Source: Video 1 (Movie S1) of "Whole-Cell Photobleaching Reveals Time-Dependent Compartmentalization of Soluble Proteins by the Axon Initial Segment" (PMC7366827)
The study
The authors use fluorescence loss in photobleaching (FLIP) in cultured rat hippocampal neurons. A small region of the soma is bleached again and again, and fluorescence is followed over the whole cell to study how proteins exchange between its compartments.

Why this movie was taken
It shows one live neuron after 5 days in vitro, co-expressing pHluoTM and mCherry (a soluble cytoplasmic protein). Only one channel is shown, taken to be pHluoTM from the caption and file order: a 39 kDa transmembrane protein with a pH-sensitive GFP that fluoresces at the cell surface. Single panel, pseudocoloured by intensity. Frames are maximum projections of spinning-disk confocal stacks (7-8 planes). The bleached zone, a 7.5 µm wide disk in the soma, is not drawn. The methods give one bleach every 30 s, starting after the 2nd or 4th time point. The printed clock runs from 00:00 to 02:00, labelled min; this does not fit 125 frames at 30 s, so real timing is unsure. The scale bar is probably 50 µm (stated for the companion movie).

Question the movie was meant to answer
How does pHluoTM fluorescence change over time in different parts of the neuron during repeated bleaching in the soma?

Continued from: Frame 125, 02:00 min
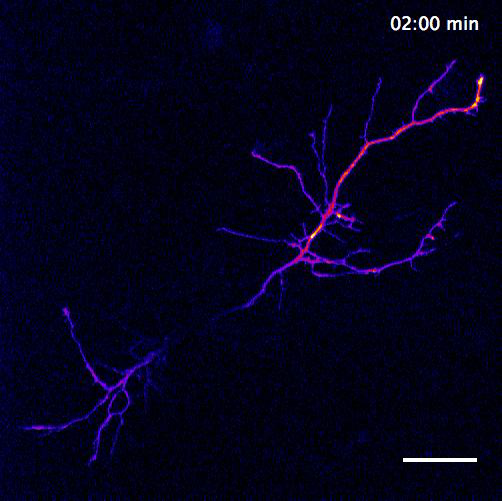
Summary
PHluoTM spans the neuron's continuous plasma membrane, where it can move laterally; trafficking and an ER pool may add to exchange. At 00:00 the soma, a long process that is probably the axon, and the dendrites are all well labelled. From about 02:00 the somatic signal falls steeply, reaches a fifth of its start by 04:00 and about 7% by 07:30. The soma then acts as a sink: bright copies reaching it are destroyed and bleached ones replace them in the neurites. By 21:30 the axon's entry, the dendritic trunk's base and the short processes around the soma are strongly depleted, and the loss keeps spreading outward, into the outer dendrites by about 41:30. The last frame, printed 02:00, is about 62:00 because the clock rolls over. The distal axon and growth cone stay bright throughout. This ordering fits lateral diffusion over tens of micrometres per hour. Meanwhile, membrane remodels locally, with travelling patches on one dendritic branch and swellings and tips that change shape.

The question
Fluorescence loss depends on distance from the bleached soma. The soma empties within minutes (00:00 to 07:30). Short processes beside it nearly disappear between 15:00 and 41:30. The dendritic trunk and proximal axon decline over the hour, leaving gradients that rise outward (21:30, 34:30, 46:30 and about 62:00). At the end, the shaft 50-75 µm along the axon and the dendritic trunk at a similar distance both keep about 40%; many outer dendritic branches lose about half, and the distal axon about a quarter, mostly early and evenly, so probably not by drainage. Axon and dendrite deplete alike at equal distances, so nothing here points to a barrier for this protein. In the companion movie, soluble mCherry leaves the dendrites within about 5 min and the distal axon mostly within 20 min, so the cytoplasm is continuous and it is the membrane protein that exchanges slowly. The movie answers the question clearly for this ordering but only partly for mechanism and rates: saturation hides the earliest somatic loss, imaging bleaching is uncorrected, and diffusion cannot be separated from trafficking.

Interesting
1. On the long dendritic side branch, a bright patch travels outward from 00:00, covering about 36 µm in 14 min (2-3 µm/min), with a probable second one near 19:30. In the companion movie mCherry peaks at the same moving place during the first minutes, so the shaft is wider there. Actin waves in hippocampal neurons travel at this speed and widen the neurite (PMC4805541, PMC5741660). Confidence is good for the first patch and low for the second. Co-imaging an actin reporter, then inhibiting actin, would test this.

2. Roughly 100 µm along the axon, a short shaft segment and a spot on a nearby twig are bright from the start to the end. Both are also bright with mCherry at first, and there they drain along with the neighbouring axon, so they are probably thicker, cytoplasm-filled places rather than sealed compartments. Local photobleaching of pHluoTM would test whether their membrane exchanges as freely.

3. The loss spreads faster than expected. The first somatic loss extends well beyond a 7.5 µm disk, and the later spread needs an apparent diffusion coefficient of about 0.5-1 µm²/s, above the 0.2-0.4 measured for a single-pass membrane protein in other cells (PMC5579168). ER mixing, vesicle transport, stray bleaching light or a wrong scale could each contribute. Confidence is low. Bleaching fixed cells would measure stray light, and an ER marker with surface quenching would reveal the internal pool.

